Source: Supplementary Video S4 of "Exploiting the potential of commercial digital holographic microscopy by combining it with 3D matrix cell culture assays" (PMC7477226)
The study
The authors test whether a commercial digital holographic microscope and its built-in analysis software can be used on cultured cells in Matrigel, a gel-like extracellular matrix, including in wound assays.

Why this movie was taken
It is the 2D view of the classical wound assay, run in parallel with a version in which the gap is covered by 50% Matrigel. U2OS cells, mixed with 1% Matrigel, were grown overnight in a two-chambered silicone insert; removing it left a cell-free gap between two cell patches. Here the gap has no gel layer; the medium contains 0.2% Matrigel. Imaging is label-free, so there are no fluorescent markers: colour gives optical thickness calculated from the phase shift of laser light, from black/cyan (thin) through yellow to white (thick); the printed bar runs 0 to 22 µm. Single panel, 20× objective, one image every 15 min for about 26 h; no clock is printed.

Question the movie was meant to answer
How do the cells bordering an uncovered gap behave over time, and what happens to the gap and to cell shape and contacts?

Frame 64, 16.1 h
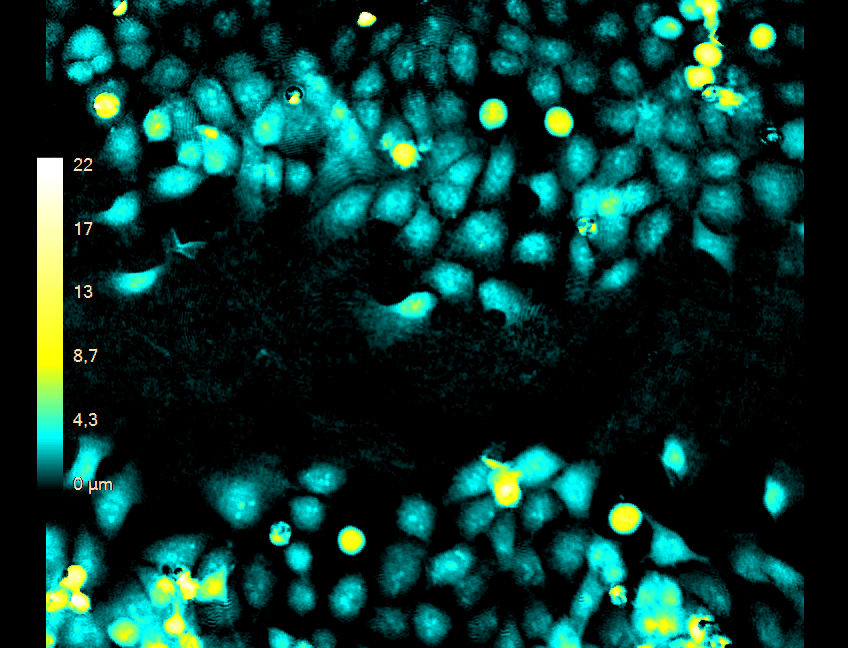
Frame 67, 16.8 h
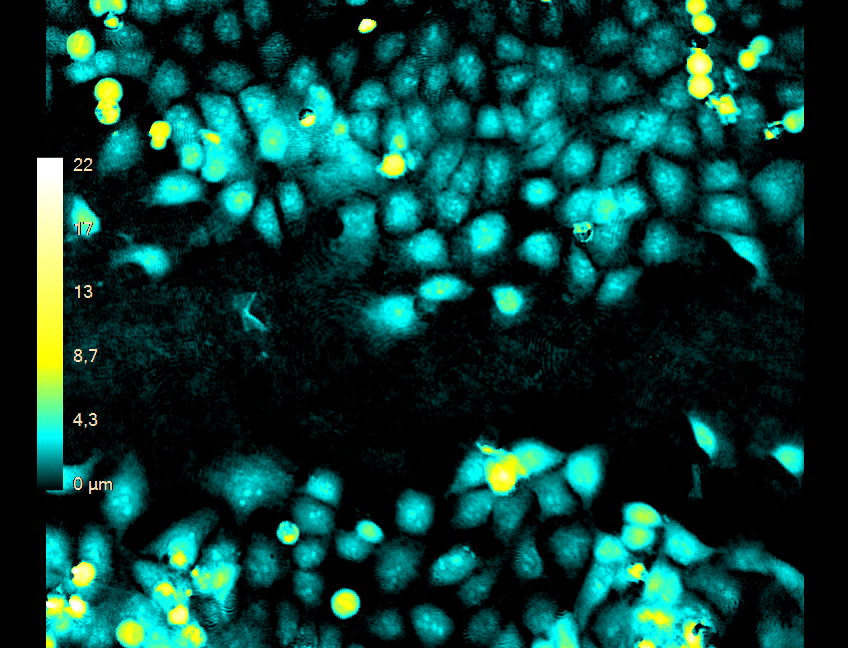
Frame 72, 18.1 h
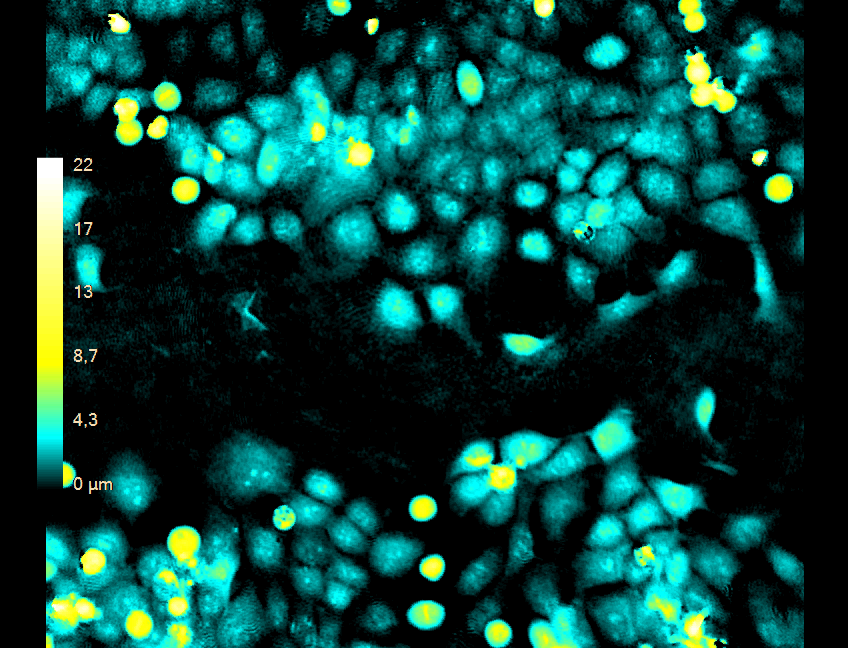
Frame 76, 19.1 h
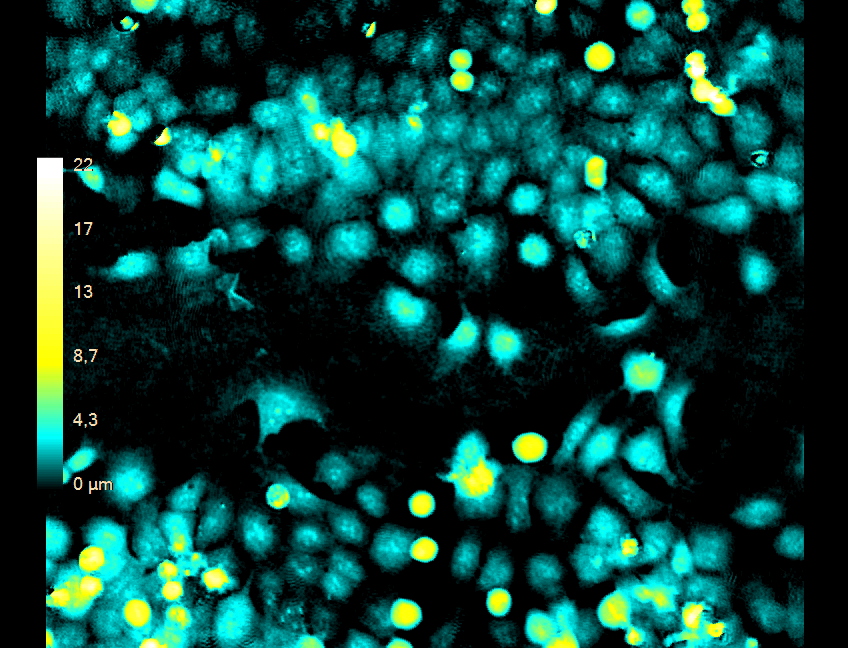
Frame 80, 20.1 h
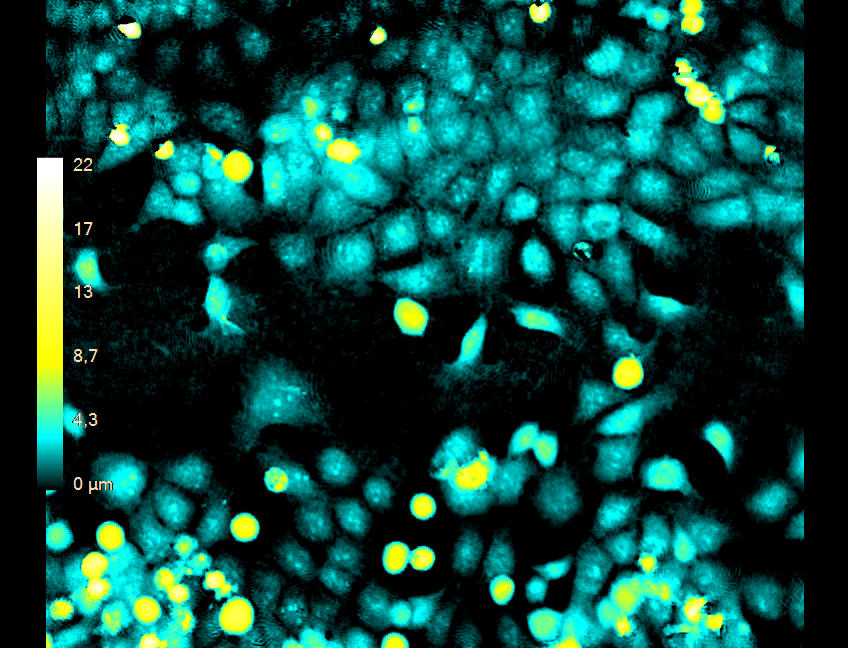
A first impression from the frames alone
Two thick bodies are gathered together over about five hours and appear to become one. Seen: two very thick round bodies in this clump stay roughly the same distance apart, several cell widths, up to about 16 h. They then approach steadily at 16.8, 17.6, 18.4 and 19.1 h, lie side by side at about 20 h, and read as one larger body at 21.4 h. The notes treat such bodies as passengers or possible corpses, but a steady convergence suggests directed transport. Established: neighbouring non-immune cells can bind and engulf dying cells, and crawling cells carry attached particles rearward on their upper surface. Inference: the cells beneath may be collecting corpses at a clump centre, or the tissue between the bodies may be contracting. Either could start a mound.

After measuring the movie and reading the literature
Two dead-looking bodies meet on a cell sheet
In one sheet of human cancer cells filling a gap, one pair of thick, probably dead bodies closed from about 100 to 20 micrometres in four and a half hours, moving relative to the cells around them, and stayed joined, but other pairs of thick bodies showed no general tendency to gather.

One pair of thick bodies, out of 91 pairs tested in this movie, came together across the cell sheet. What moved them is untested: there is no death stain, membrane label, height measurement or inhibitor.

The sheet carries very thick, round objects. Some are mitotic and brief; others persist for many hours and look dead or dying, though a phase image cannot prove it. Body A is one track from frame 9 to 103. Body B is so thick that for several hours its phase wraps and it shows as a dark ring, so its early positions were read by eye. Their spacing wandered between 99 and 141 px until 16 h, then fell to 24 px at 19.1 h, roughly from 97 to 20 µm by the Figure 4a bar. They lay side by side for over an hour and were one object from frame 84 to the end. Whether they touched and parted in between depends on the threshold. The joined thickness sum is 6-8% above that of the two parts, a loose match because each part varies and the joined body later shrinks.

The first reader's refutation test was whether flat cells between converge at the same rate. They did not. A moved 61 px left while tracers on surrounding cells moved a median of 2.4 px; tissue closing accounts for 1 to 20 px of about 100. A moved from the end of an elongated cell to above its body. Movement relative to the sheet is therefore seen. That the cell beneath did the carrying is an inference, and the carrier was not identified.

The stronger reading, collection at a clump centre, is not supported. The median change in spacing was -1.6 px over 91 pairs here and -3.8 px over 74 pairs in the Matrigel wound, where none met; the only other large approach here was a tracking error. These tests are limited, because mounds break tracks. Mounds do grow in both movies, and that remains unresolved. A single meeting is what loosely held passengers on moving cells could give by chance.

The paper does not mention it, although Figure 4a and 4e appear to show the joined body. Attachment and engulfment of dead neighbours is established; the nearest published gathering is the coalescence of living tumour aggregates in Matrigel. I rate this real, single and ordinary: probably cell-borne debris that met and stuck.

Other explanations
1. Tissue contraction. Predicts 1-20 px of closing, not about 100. A minor contribution is possible; as main cause about 5%.
2. Directed gathering to a clump centre. For: both move inward; A's x path is fairly persistent (66 px net of 88 px). Against: in S4 the median separation change over 91 pairs is -1.6 px, and only 1 of 91 is a genuine close approach; in S6 0 of 74 meet (median -3.8 px). About 10%.
3. Overlap in projection at different heights. The joined body rounds up and lasts 5 h, but height was not measured. About 10%.
4. Phase-unwrapping artefact. B is wrapped before frame 68, so the early separation is softer; both are resolved during most of the approach (frames 68-76). Rejected as the cause of the approach.
5. Confusion with mitotic cells. The rounded cells at (275,150), frame 60, and (299,171), frame 82, divide nearby but are other objects.
6. Active crawling of the bodies themselves, or engulfment by one cell: not resolvable; together about 5%.

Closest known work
PMC4366230 (opened) is nearest in behaviour: tumour-cell aggregates in 3D Matrigel are pulled together by contracting facilitator and probe cells. Same: thick bodies are brought together and join. Different: living aggregates inside gel after more than 100 h, with visible cellular cables; here single-cell-sized, probably dead bodies on a sheet.
PMC7864402 (opened): adherent layers of normal cells attach to and engulf dead cells. Same: attachment of dead cells to living ones. Different: sideways carrying was not described in the passages read.
Abstract only: PMC6695441 (non-professional phagocytosis by 21 normal lines); PMC5338862 (melanoma coalescence in Matrigel).
What is left as new: only this one described meeting, with movement relative to the sheet measured.

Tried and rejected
Contraction by dense flow: rejected as main cause.
General gathering: with tracks of at least 9 frames, the S4 test recovers A-B (96 to 21 px, the positive control) and one other approach over 45 px (127 to 61 px); inspection shows the latter is a track jumping from a rounded cell to a small body. The other 89 pairs were not inspected one by one. The stricter run (41 pairs, 1 reaching under 35 px, a 61 to 32 px pair at lower left, not followed up) missed A-B itself, so it is not used as a null. Mounds and merged masses break tracks, so both tests can miss gathering.
S6: one approach of 114 to 68 px in 74 pairs, no meeting. A large granular mound does grow there by thick clumps running together, which favours gathering in that culture, but bodies cannot be followed singly. The lower-left mound of S4 also thickens and was not resolved.
A's rise in thickness sum at frames 69-73 is only partly explained by the thicker cell beneath.
A gap-debris drift check was unreliable; jitter of a few px is shared across the field.

